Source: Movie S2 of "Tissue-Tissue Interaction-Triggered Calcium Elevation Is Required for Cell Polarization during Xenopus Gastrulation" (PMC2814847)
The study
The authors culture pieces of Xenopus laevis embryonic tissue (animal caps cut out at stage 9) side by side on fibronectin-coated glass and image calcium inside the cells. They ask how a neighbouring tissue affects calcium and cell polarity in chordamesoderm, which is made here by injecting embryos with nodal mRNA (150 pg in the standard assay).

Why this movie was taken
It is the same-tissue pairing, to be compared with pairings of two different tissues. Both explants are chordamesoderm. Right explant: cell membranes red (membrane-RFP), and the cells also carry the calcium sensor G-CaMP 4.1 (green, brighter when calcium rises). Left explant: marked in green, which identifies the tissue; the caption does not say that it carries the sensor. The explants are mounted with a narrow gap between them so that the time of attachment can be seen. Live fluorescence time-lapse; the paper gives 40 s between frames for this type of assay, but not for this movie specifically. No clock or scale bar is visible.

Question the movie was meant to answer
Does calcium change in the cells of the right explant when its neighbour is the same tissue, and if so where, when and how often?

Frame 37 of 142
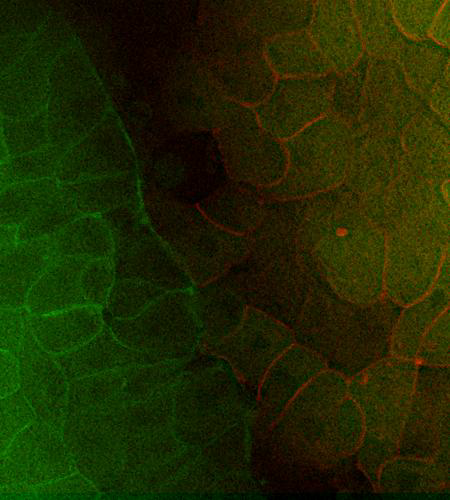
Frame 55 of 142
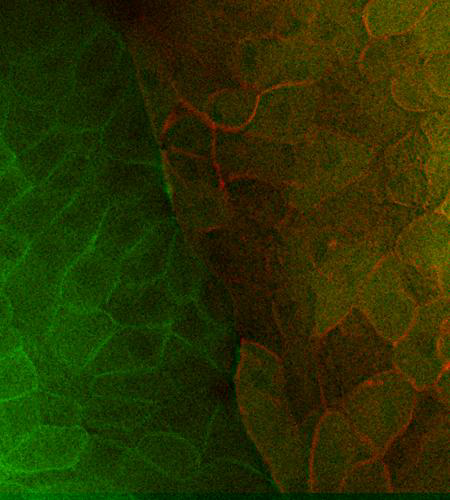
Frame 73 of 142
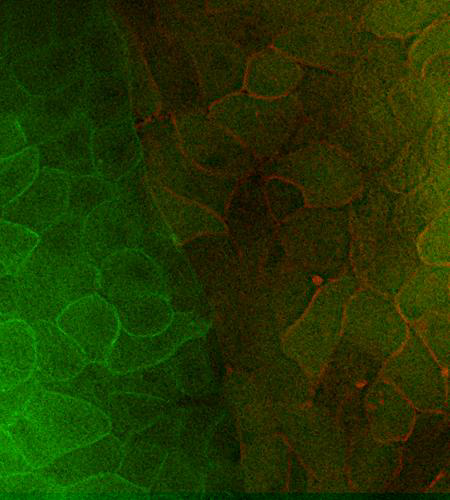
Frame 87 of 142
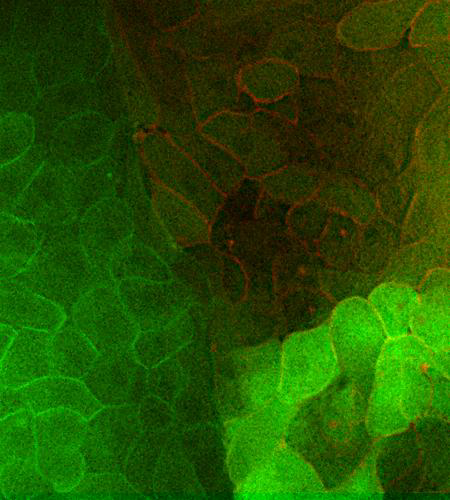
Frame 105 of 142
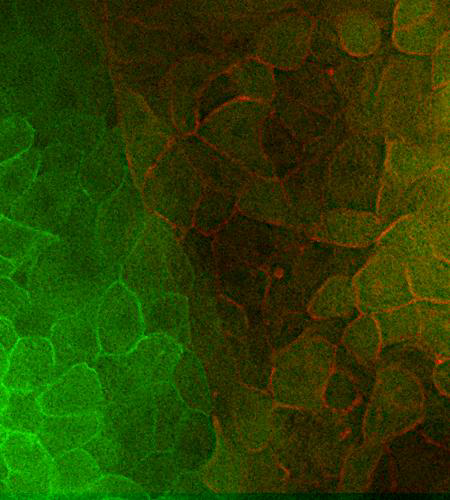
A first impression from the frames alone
The same joined patch of cells fires together twice in a same-tissue pairing. Seen (notes for frames 66 and 90, which are not on the contact sheets): about ten to a dozen adjoining cells more than double in G-CaMP for one frame, and many of the same cells do so again 24 frames later, about 16 min if the interval is 40 s. Some cells inside or beside the patch stay dim. Known: gap junctions can pass IP3 or calcium between embryonic cells. Inference: chordamesoderm may contain semi-stable coupled compartments that fire without a different tissue as neighbour, so the neighbour might change how often they fire rather than create the ability.

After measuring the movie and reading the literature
Same cell group flashes calcium twice, edges shift
In one recording of frog embryo tissue lying against the same kind of tissue, a joined group of cells flashed with calcium together twice, 24 frames apart, and 10 of 12 cells that could be followed took part both times while two dropped out.

Three limits come first. The movie is too slow to show how a flash spreads, it contains no test of gap junctions or ATP, and it offers one pair of events in one explant.

Within those limits the observation holds. The sensor explant is mostly quiet, but large joined groups light up for a single frame at 66 and 90 at the top, and at 87 at the lower right. I followed cells by red outline from 65 to 91. Of 12 that fired at 66, ten fired again, 2.3- to 3.8-fold; a spindle cell and an outlined top-right cell did not. Ordinary frames never exceeded 1.29-fold, and neither the red membranes nor the left explant brightened. By area the repeat is less complete: 95% of the second patch lies inside the first, but only 70% of the first fires again.

One detail is wrong in the first report: the dark strip cell inside the patch does respond, from a low baseline. A dark cell at the lower edge hardly changes.

A stable coupled compartment would give nesting like this. It is weakened by the two lost cells, by shifting outlines around a shared core in S10, and by S1, where groups mostly fire in different places and a late event covers nearly all. Random patches of this size overlap as well in about a tenth of pairs, or a quarter for the best of three, so chance is open. I prefer events that spread over overlapping, variable territory, as the paper's 3-s series shows for this tissue. That is inference for this movie.

Movement did not rise clearly before the flashes. Across all three large flashes (66, 87, 90) the firing patch appeared to gain about 4% in area, more than in 23 ordinary intervals, while the other patch did not at 87 or 90. This was found after looking and may include local focus change; it is a lead only.

The paper already plots flashes with a chordamesoderm neighbour and a few in lone explants (Fig 1B), so that the neighbour changes frequency is not new. Fig 3 shows same-tissue contact shape, no calcium. It does not report which cells repeat. Repeated wave territories are known in fly wing discs, about every 14 minutes. This is a new example of a known behaviour, of modest interest.

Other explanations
1. Semi-stable coupled compartment (first reader). For: 10 of 12 cells, 95% nesting, one dark edge cell near baseline both times. Against: 2 of 12 cells and 30% of area drop out; S10 outlines shift; the dark cell thought silent fires. Needs a coupling test, which cannot be run here. About 20%.
2. Overlap by chance of large patches in a small field. Three random discs gave a Jaccard of at least 0.656 in 9-11% for a given pair and 24-30% for the best of three pairs (crude model). Not excluded; can hold together with the leading account.
3. Common mechanical trigger. Test run: movement in the two frames before each flash was not outside the movie's range (speeds 3.2-4.1 px at 64-66 and 2.8-3.3 at 88-90 against mean 3.1, SD 0.6; the highest, 65 to 66 at 4.08, ends on the flash frame). No sign of a preceding jump, but force was not measured. About 10%.
Movement afterwards is larger: 66 to 67 5.3 px, 90 to 91 4.3 and 91 to 92 4.1, and flows that skip the flash frame give an apparent patch area gain of 4.2%, 4.0% and 4.0% across 66, 87 and 90, above the largest of 23 ordinary intervals (2.85, 2.40, 2.58). The upper patch gains only 1.1% when the lower one fires, and the lower one -0.2% when the upper one fires. This came after looking, is unconfirmed by hand outlines and could include a local focus change. It points to movement with or after calcium, not before.
4. Display, gain or saturation artefact: under 1%.

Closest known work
Nearest: PMC4980486 (passages read). Fly wing-disc calcium waves ex vivo recur about every 13.9 min (22 discs), with the spatial pattern generally repeated within a disc; need IP3 receptor and innexin 2. Same: recurring multicellular events over repeated territory, similar interval. Left as new: only the example in Xenopus chordamesoderm beside the same tissue, one pair of events.
PMC5317010 (passages read): disc waves, spikes in local domains of neighbouring cells, recurring initiation points, blocked by carbenoxolone. Different tissue.
PMC2814847 (source, read): multicellular flashes in the same tissue, repeat membership not analysed.
PMC5799360 (passages read): Xenopus leading-edge mesoderm, almost all transients single-cell, 180-210 s.
PMC6312409 (abstract only): periodic gap-junction waves in mouse cochlea.
The earlier Xenopus convergent-extension wave study cited as ref 9 was not found and not read.

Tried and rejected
Focus, gain, saturation: rejected by red and left-explant controls. Repeated frames: none. 'Dim cells inside do not respond': rejected for the dark strip cell. Movement before the flash as trigger: not found. Frame 41 versus 87 as a second repeating patch: cells could not be followed, not claimed. A shared starting point: dropped as a claim, since no front is resolved. S9 small detections are contaminated by the authors' added dots, so only large areas were used. First optical-flow map was ragged; it supports, and does not replace, the outlines followed by eye.

